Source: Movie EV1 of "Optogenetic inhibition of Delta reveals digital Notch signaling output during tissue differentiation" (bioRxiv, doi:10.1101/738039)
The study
The authors engineer the endogenous Drosophila gene for Delta, the transmembrane ligand of the Notch receptor, so that the protein carries CRY2, a plant photoreceptor that responds to blue light. They use it to manipulate Notch signalling with light in embryos and other tissues.

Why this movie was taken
It is part of the basic characterisation of the tagged protein. It shows the ectoderm of a living stage 5 embryo heterozygous for Delta::GFP::CRY2. The single greyscale channel is GFP fluorescence and reports where the tagged Delta is. The same 488 nm light (0.6 mW) both excites GFP and photo-activates CRY2, so activation starts with the first frame. One panel; the methods describe a single confocal plane 3 µm below the apical surface. Frames are 2 s apart, and the printed clock runs from 0 to 120 s. Scale bar 10 µm.

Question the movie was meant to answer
Does the distribution of tagged Delta in ectoderm cells change during blue-light exposure, and if so, how and how fast?

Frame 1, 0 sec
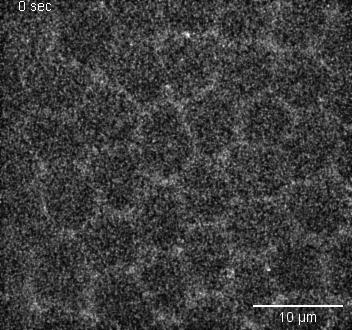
The ectoderm here is a sheet of cells still forming at stage 5, when membranes grow down between the nuclei of the syncytial embryo. Delta is delivered to these membranes, where its extracellular part can bind Notch on the neighbouring cell. From other work, the signalling cell must then ubiquitinate and endocytose Delta, and the resulting pull exposes Notch to cleavage (PMC11887331), releasing its intracellular domain to the nucleus. Signalling therefore depends on Delta being at the surface, mobile and able to be internalised.

CRY2 is known to self-associate after blue-light absorption, and holding it in a membrane promotes clustering because its local concentration rises (PMC5482817). Fused to Delta, it could cross-link ligand molecules into clusters, and the movie tests whether that redistributes them. Untagged Delta from the other allele is invisible here.

At 0 s tagged Delta is sparse and mostly dispersed: weak, broken signal follows the borders of cells about 6 µm wide in a partial honeycomb, with only two or three brighter spots. Those spots may be vesicles or small pre-existing clusters; single-pixel grains cannot be told from noise at this signal level. Since imaging itself activates CRY2, this frame is the nearest available to a dark state, taken probably before much oligomerisation could occur.

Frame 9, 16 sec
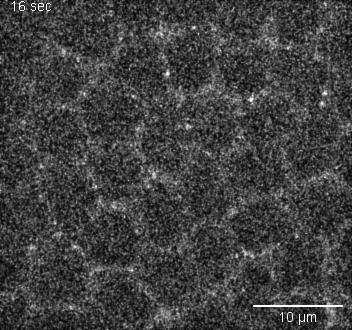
Tagged Delta is starting to gather into clusters within the first seconds of light. Compact spots brighter than the surrounding membrane signal become more frequent from about 8 s, and by 16 s several stand out, most of them on or close to cell borders. Some, such as one on a border in the upper part of the field and a close pair at its right edge, can be followed over several frames, so they are not just noise.

Light-activated CRY2 is probably linking Delta molecules that meet as they diffuse in the membrane. Each small oligomer offers several binding sites and can capture more ligand, so a few seeds would become visible first. The faint honeycomb remains, which suggests much of the Delta is still dispersed. Endocytic vesicles, or spots drifting into this single plane, could explain some puncta. These frames cannot show whether the clusters are at the surface or internalised, or whether Notch is clustered with them.

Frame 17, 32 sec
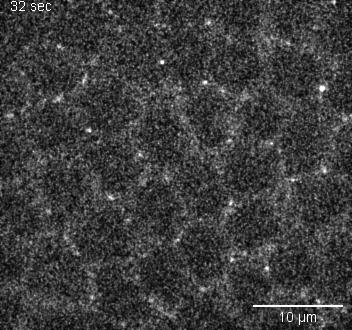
Delta clusters are now growing as well as forming. Bright compact spots in this plane rise from about 8 at 16 s to about 24 by 32 s, and the brightest are rounder and stronger. In the close pair followed earlier, the gap narrowed from nearly 2 µm at 10 s to about 1 µm by 20 s but then stops closing. From 26 s the lower spot fades in place, still just visible about 1 µm below its partner at 28 s, while the upper one brightens. That is not a visible merger: the lower cluster probably left this single plane, although transfer of Delta between the two cannot be excluded. The border spot in the upper part of the field lasts to 26 s, is lost at 28 s, and what is probably the same cluster returns at 30 s, briefly double, having shifted by about 1.3 µm overall by 32 s.

The growth fits CRY2's multivalency: small oligomers would capture diffusing Delta, giving fewer free molecules and larger assemblies. Bleaching would dim spots, so it cannot explain their brightening. Many spots still lie along borders, and patchy membrane signal remains between them, so Delta is only partly gathered. Its depletion from the membrane is not yet clear above the flicker. Endosome fusion could look similar, and this movie has no surface or endocytic marker to separate the two.

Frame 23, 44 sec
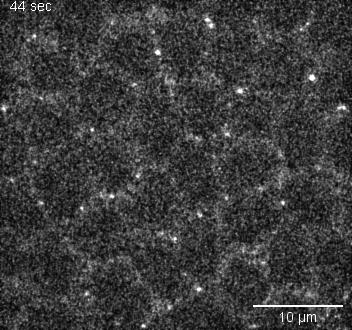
Delta clustering is continuing, with bright clusters in the plane rising from about 24 to about 31, and more of them can be followed from one frame to the next. A cluster on the left-hand border of the sheet strengthens from about 34 s and persists. Others brighten near the right side by 42–44 s, and a tight pair at the top of the field stays together, unmerged, from 40 s. The bright survivor of the earlier close pair remains essentially single. Its brief dimming at 36 s and recovery show how axial movement can mimic loss or growth in a single plane.

The two brightest clusters shift the same way by about 1.2–1.7 µm in 12 s, and the surrounding honeycomb itself moves about 1.0–1.3 µm in that direction. Sheet movement therefore accounts for most of the motion, and directed vesicle transport need not be invoked. CRY2 cross-links are probably still recruiting Delta from the membrane. The honeycomb looks more fragmented at 44 s, but arcs remain and border signal was clear at 40 s, so depletion is suggestive at most. Whether these clusters sit at the surface or inside endosomes remains open.

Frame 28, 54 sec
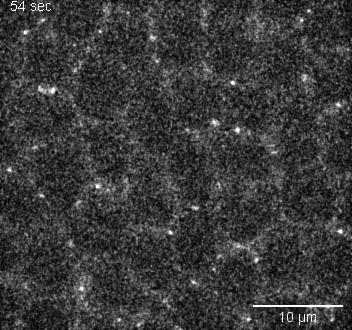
Delta is still gathering into clusters, now in a local stretch of membrane as well as in isolated spots. Near the upper left, a faint border segment at 46 s strengthens over about 8 s into a roughly 2 µm row, with two bright lobes by 54 s. CRY2 cross-linking probably captured Delta along that contact, though an assembly rising into this plane would look similar.

Other clusters fade: the brightest one near the right side holds until 52 s, then is only a diffuse patch at 54 s, and the top pair is largely lost by 48 s. Such abrupt loss suggests movement out of focus more than disassembly, and it tempers my earlier impression of stability. Several separate clusters shift together by about 1 µm in 10 s, strengthening the case for sheet movement over individual vesicle transport.

Cell-border signal is still visible at 52 s, so membrane Delta is not clearly depleted. The total number of clusters has not obviously risen, and internalisation remains unresolved.

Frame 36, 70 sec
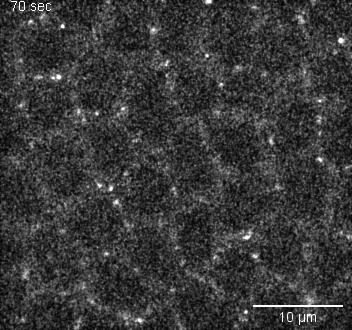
Delta clusters lie mainly on cell contacts, and a few contacts now carry short strings of beads, which suggests that CRY2 is gathering the ligand within each stretch of membrane rather than drawing it to one site per cell. Nearly nine in ten bright clusters sit within 0.5 µm of a border, where about a third would fall by chance, and their number has risen from about 30 to about 40. In the upper left, the row noted at 54 s persists, and by 70 s it shows two compact spots with a fainter tail. In the lower right, a diffuse border streak becomes a short, bright assembly. A neighbouring pair just left of centre stays about 1.1–1.5 µm apart from 62 to 70 s without merging, so proximity alone does not guarantee rapid coalescence.

The cluster above and right of the centre brightens and looks double at 62–64 s, then is lost by 68 s, and the beads on the contact below it fade by 70 s, probably by leaving the plane.

Between 60 and 64 s the honeycomb is clear around dark interiors, so border Delta is still present and the fragmentation noted at 44 s was not lasting depletion. Border alignment favours membrane-associated clusters, but does not exclude endosomes just beneath.

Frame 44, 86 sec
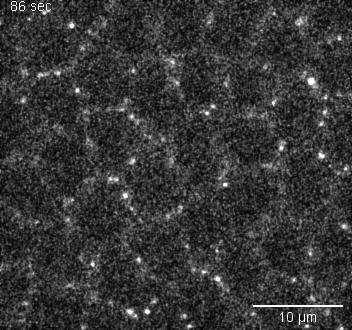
Delta is now more widely clustered along the cell contacts, and more distinct puncta share the plane than at 70 s. Beaded strings persist along the upper-left contact and down the right-hand border, while another is visible in the lower centre by 84–86 s. This persistence strengthens the idea that CRY2 gathers Delta locally within each contact.

The pair just left of centre closes from about 1.3 to 0.8 µm, with two lobes still distinguishable at 86 s. It and the cluster below shift the same way by roughly 1 µm, as expected if the sheet carries them, but the narrowing gap means the two clusters also move relative to each other. Slow coalescence is possible, though not complete.

The brightest cluster, near the upper right, strengthens abruptly between 80 and 84 s, probably by entering focus or by fusion rather than by gradual recruitment. Dispersed border Delta remains, so clustering is still incomplete, and internalisation remains unresolved.

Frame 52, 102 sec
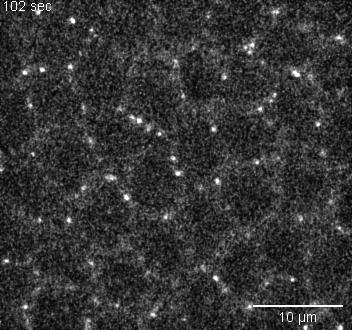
Delta on some contacts is now seen as separate clusters with dim membrane between them. In the upper left, the row seen at 86 s lies on one contact about 5 µm long; its brightest bead disappears between 94 and 96 s, and by 100–102 s the contact carries three compact spots about 2 and 3 µm apart, one at each end, where three cells meet, and one between. Local condensation of membrane Delta would give this, but the two-second change is also what a small focus shift would do. One cell just left of centre is now ringed by beads. Several sit on its upper contact, and on the next one a faint patch gives way to a spot by 90 s and to two from 96 s, which move from about 1.3 to 1.8 µm apart by 102 s. The pair on its upper-left side alternates between one body and two, still about 1.2 µm apart at 98 s, so its single outline at 102 s is not evidence of coalescence.

Cluster number has not clearly risen, since the right-hand string thins and the bottom group disappears by 92 s, probably out of focus. The honeycomb is still traceable at 96 s, so dispersed Delta remains. About four in five bright clusters lie within 0.5 µm of a border, so movement deep into the cytoplasm is not evident after about 100 s of light, though shallow endocytosis remains possible.

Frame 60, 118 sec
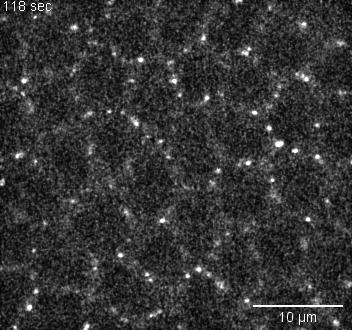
After nearly two minutes of light, more of the tagged Delta is in discrete clusters, and their number rises again, from roughly 55 bright ones at 102 s to about 70. They still hold only about a quarter of the signal above cell-interior level, against about 5% in the first 15 s, so most Delta in this plane is not in bright clusters. The clearest new case is right of centre: a faint spot at 104 s becomes the brightest assembly in the sheet by 110 s, elongates at 112 s, and by 116 s shows a large body with smaller neighbours. By 118 s, five clusters about 1.8–2.5 µm apart run for some 9 µm around one side of a cell, across more than one of its contacts and past the corners between them. Local CRY2 capture could produce such beads, but the six-second rise may also be membrane entering focus, and the later separation may be fission or clusters moving apart.

The upper-right body is a pair about 0.9 µm apart that stays double from 104 s, so close clusters need not merge. The beads left of centre thin after 108 s, probably leaving the plane.

Border Delta remains traceable at 116 s, so clustering starts within seconds but is incomplete. Cross-linking probably limits Delta's mobility; whether it blocks internalisation or signalling cannot be read here.

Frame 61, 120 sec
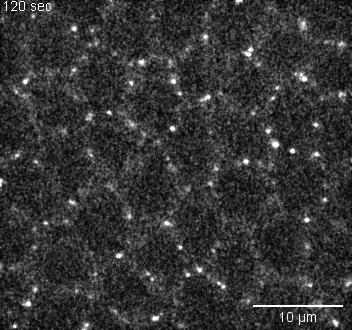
Delta remains in discrete clusters along the contacts, with no change in overall pattern over these last two seconds. Four of the five beads right of centre persist in order, each shifting by roughly 0.2–0.6 µm where the surrounding sheet shifts about 0.2 µm, so these assemblies hold together over this step. The uppermost bead dims sharply, more likely leaving the plane than dissolving.

Above the centre, a spot with a faint tail becomes a short row about 1 µm long, as expected if CRY2 cross-links Delta along one membrane, though a tilted contact entering focus could look the same. Left of this row and below it, two border spots dim as a bright one appears nearly 2 µm away. It lies on a faint contact rather than inside a cell, and a weak signal, barely above noise, was already there at 118 s, so it more likely rose into focus than travelled as a fast vesicle.

Tagged Delta has therefore partly redistributed within tens of seconds of light, while faint border signal remains. Surface and endocytosed clusters still cannot be distinguished.

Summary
Delta sits in the membranes of the forming stage 5 ectoderm, where it can bind Notch on neighbouring cells. Here each tagged molecule carries CRY2, which oligomerises in blue light. At 0 s tagged Delta is weak and mostly dispersed along a broken honeycomb of cell borders. Compact clusters become more frequent from about 8–16 s, and brighter, rounder ones stand out by 32 s. By 70 s a few contacts carry short strings of beads, and by 102–120 s discrete clusters are scattered along borders across the sheet. Bright clusters in the plane number at most three in the first 6 s, about 8 by 8–16 s, 24 at 32 s, 40 at 70 s, 60 at 84 s and 70 at 120 s, although within a given 10–16 s the count can stall as clusters enter and leave focus. The honeycomb looks fainter at the end, but border signal between clusters falls only about 20%, no more than the general dimming. CRY2 is probably cross-linking Delta that meets by diffusion within each contact, so dispersed ligand is partly gathered into multivalent assemblies, which drift largely with the sheet.

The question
Yes: tagged Delta changes from a mostly dispersed border distribution to a mixture of dispersed border signal and discrete clusters. The first clusters are recognisable within about 8–16 s, they are evident by 32 s, and they are still accumulating at 120 s, with no plateau. By the end they hold roughly a quarter of the signal above cell-interior level, against about 5% in the first 15 s; dim or unresolved clusters would add to this. The movie answers the "how and how fast" clearly as a description; compare 2, 32, 70, 102 and 120 s, since the very first frame is about 10% dimmer overall than the next. It answers the mechanism only partly. There is no dark or CRY2-free control, so dependence on light and CRY2 is inferred. Bleaching and focus drift prevent a reliable measure of membrane depletion, and without a plateau there is no half-time. The movie does not show whether clusters are surface-bound or endocytosed, or whether Notch signalling changes.

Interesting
Clusters may favour the corners where three cells meet. Late in the movie about 45% of border clusters lie within 0.7 µm of a corner, which makes up about 20% of the border area. Bright clusters average roughly one per contact, and the striking row right of centre at 118 s, with gaps of about 1.8–2.5 µm, runs over more than one contact. Corners could trap diffusing Delta or simply hold more membrane. Confidence is low to moderate, and regular spacing is not established. Imaging volumes with a membrane and a corner marker, varying light dose and disrupting cortical actin, would test it.

Some close clusters stay separate: one pair held about 1.1–1.5 µm from 62 to 70 s, another stayed double at about 0.9 µm, and no merger was clearly seen. Clusters may be anchored, perhaps by Notch, or lie on opposing membranes. Confidence is low to moderate. Two-colour Notch imaging, FRAP and mosaic embryos, with tagged Delta in only one of two neighbours, would separate these.

Few bright clusters occupy cell interiors late on: about 85% lie within 0.5 µm of a border, against a third by chance. This could mean that cross-linked Delta is internalised slowly. Confidence is low, given one plane and two minutes. Surface antibody labelling, Rab5 markers and dynamin inhibition (shibire-ts), with dark and CRY2-free controls, would test it.

